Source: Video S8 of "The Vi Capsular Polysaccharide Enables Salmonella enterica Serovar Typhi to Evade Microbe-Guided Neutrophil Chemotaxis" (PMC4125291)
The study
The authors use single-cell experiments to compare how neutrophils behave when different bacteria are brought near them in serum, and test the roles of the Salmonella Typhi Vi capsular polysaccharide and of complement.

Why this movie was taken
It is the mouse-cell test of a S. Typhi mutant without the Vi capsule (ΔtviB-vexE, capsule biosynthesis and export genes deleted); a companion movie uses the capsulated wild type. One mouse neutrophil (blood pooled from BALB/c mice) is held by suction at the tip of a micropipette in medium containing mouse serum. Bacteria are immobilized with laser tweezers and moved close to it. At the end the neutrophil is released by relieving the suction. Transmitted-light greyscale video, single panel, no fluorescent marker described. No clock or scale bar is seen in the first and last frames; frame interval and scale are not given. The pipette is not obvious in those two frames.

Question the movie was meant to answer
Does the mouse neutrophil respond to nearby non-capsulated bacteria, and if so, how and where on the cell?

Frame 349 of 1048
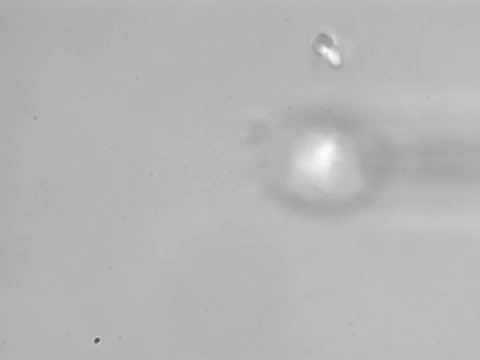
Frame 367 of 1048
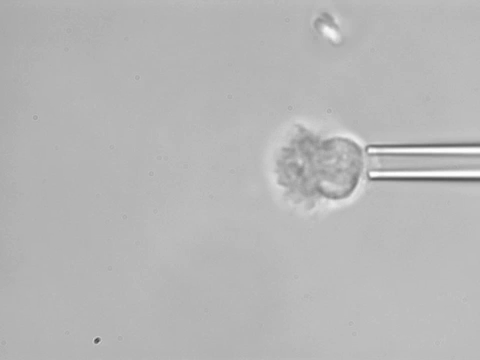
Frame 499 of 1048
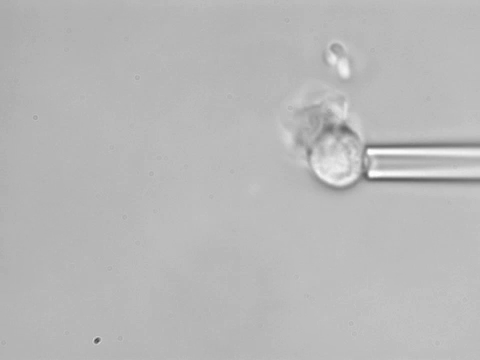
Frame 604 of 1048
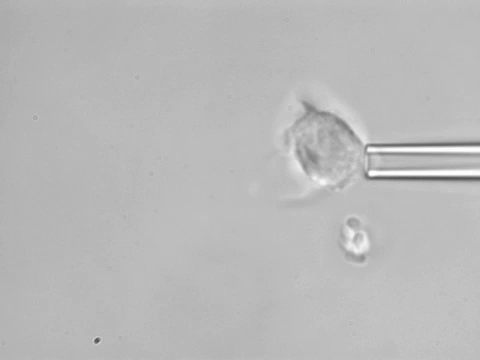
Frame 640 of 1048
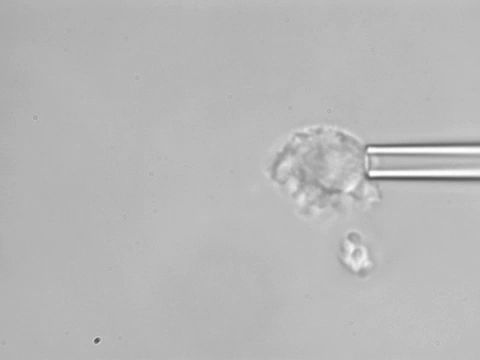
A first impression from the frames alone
The front sweeps around the cell in one ordered arc and overshoots a nearly stationary target. Seen: folds lie on the far side (389), then at the free end (419), obliquely toward the bacteria (449-479), almost at them (499-509), and finally fanned past the target line over the pipette (539). The source hardly moves until about 531, so the turn does not track a moving source. The overshoot begins before the source leaves. A similar ordered sweep in the other rotational sense follows at 700-778. Inference: the front may behave like a laterally travelling Rac-actin wave, with slow inhibition left behind it and inertia of its own, which the attractant only biases. The pipette contact may act as a boundary that reflects it, giving a pendulum-like motion. Established: actin and Rac waves occur in neutrophil-like cells. A reciprocating front during sensing of a trapped pathogen is not explained by the background.

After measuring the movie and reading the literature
Neutrophil front turns toward bacteria in steps
In one filmed case, a mouse neutrophil held on a pipette took several minutes to turn its ruffled front toward bacteria and went about 20 to 30 degrees past them, but it turned in steps, and a second swing was mostly the whole cell pivoting.

A neutrophil facing complement-activating bacteria should put its ruffled front on their side. The first reader saw the front of this pipette-held mouse cell run around it in one arc, pass the bacteria and fan over the pipette, and proposed a travelling Rac-actin wave reflected by the pipette.

The tests that the wave needs cannot be made here: there is no reporter, no 3D imaging, no bacteria-free record and no fixed source. What can be counted speaks against a regular overshoot: the front passed the bacteria in 1 of 4 approaches in this movie and in none of five other movies opened, of which only two were traced.

That one passing is visible. With the pipette masked, the front lies at about 214 degrees at frame 389, crosses the source direction (91 degrees) at about 506, and reaches 60 degrees by 535; it is 20 degrees past by 511-517, before the bacteria are taken away. The fan over the pipette is plain.

The single ordered arc is not. The path is 234 degrees for a net 149, with 45% of steps not in the turning direction. The angle wanders, steps from 200 to 156 degrees at 445-451 as the lower part of a broad front retracts and an upper tuft persists, rests near 140, then turns quickly at 493-513. During that turn the bacteria were withdrawn from 84 to about 120 pixels and another joined. Against a purely stepwise reading, contour peaks move in sequence through neighbouring angles at 481-537, as lateral travel would give; one focal plane cannot tell this from new folds growing beside old ones.

The second sweep is mostly a pivot: the body turns 77 of the front's 105 degrees at 705-729 and 41 of 54 at 753-775, but only 38 of 93 in the outward swing before. It stops short of the target. No clear period appears, and the return after 539 follows relocation of the bacteria.

The best explanation is delayed, stepwise re-orientation of a polarised cell. Spontaneous wandering is a serious rival: at 545-755 the front never faces the bacteria within 45 degrees, and large swings occur while they sit still.

The paper prints stills of both sweeps as chemotactic pseudopods (Fig S3B) without angles. The nearest paper opened describes re-orientation of held neutrophils toward fungal targets; Rac overshoot by local feedback is known in HL-60 cells. What is left as new is the course of one turn in one cell.

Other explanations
1. Spontaneous wandering of an active front; crossing the source is a coincidence. For: swings of 60-100 deg at 170-345 while the source stays at 90 deg; drift in the capsulated control; 0% facing at 545-755; overshoot in 1 of 4 approaches. Against: the front comes within about 30 deg of the source at 325-340, crosses it at ~505, and comes within 15 deg at 769-775; facing is better at 92-150 (66% within 45 deg) and 763-890 (58%). About 0.3.

2. Travelling Rac-actin wave with inertia and refractory wake (first reader). For: sequential radius peaks at 481-537; one overshoot. Against: variable speed, backtracking, the step at 445-451, second sweep mostly body rotation, overshoot in 1 of 4. No reporter, so the mechanism itself is untested. About 0.07.

3. Reflection at the pipette, pendulum. For: the front turns back near the pipette at ~539. Against: the return coincides with relocation of the bacteria; turning points also lie far from the pipette (148 deg at ~255, ~130 at ~575); autocorrelation has only a weak secondary peak of 0.13 (lag 84 frames) at 170-345 and none positive at 365-890. About 0.02.

4. Projection or focus artefact. Source, cell and focus were shifted at 495-523, so part of the turn may be a 3D front coming into view. It does not explain the in-focus fan at 527-539. About 0.06.

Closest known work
NEAREST: PMC4466529 (opened), the same type of assay with human neutrophils and fungal targets. After relocation the cell retracted the old pseudopod within 1-2 minutes while extending a fresh one. Same: re-orientation of a held cell. Differs: replacement rather than lateral displacement; no overshoot in the passages read.

PMC10553818 (opened, 37): HL-60 optogenetics. Lateral edges are sensitive, side stimulation makes cells turn continuously, and Rac polarity overshoots through local negative feedback. Differs: no pathogen; adherent or latrunculin-treated cells.

PMC5614560 (opened, 39): neutrophil-like pseudopods are sheets and rosettes, more active during direction changes.

Seen as abstracts only: PMC12874148 (35), PMC12088397 (28), PMC6705860 (29).

LEFT AS NEW: only the measured course of one turn in one mouse cell, with one passing of the target by 20-30 deg.

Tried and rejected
Three earlier trackers: pipette halo or misplaced pivot. Constant speed: rejected. Pendulum period: none clear. Pipette reflection: unsupported, as the return follows relocation of the bacteria. Whole-cell rotation: accepted for the return windows of the second sweep; small or opposite in sign in the first. Source tracks in S6 and S7 have gaps, so no facing statistics were taken. Not done: random-walk null, moving-pivot recomputation, and angle traces for S2, S11 and S12. The literature search cannot exclude earlier reports of overshoot.

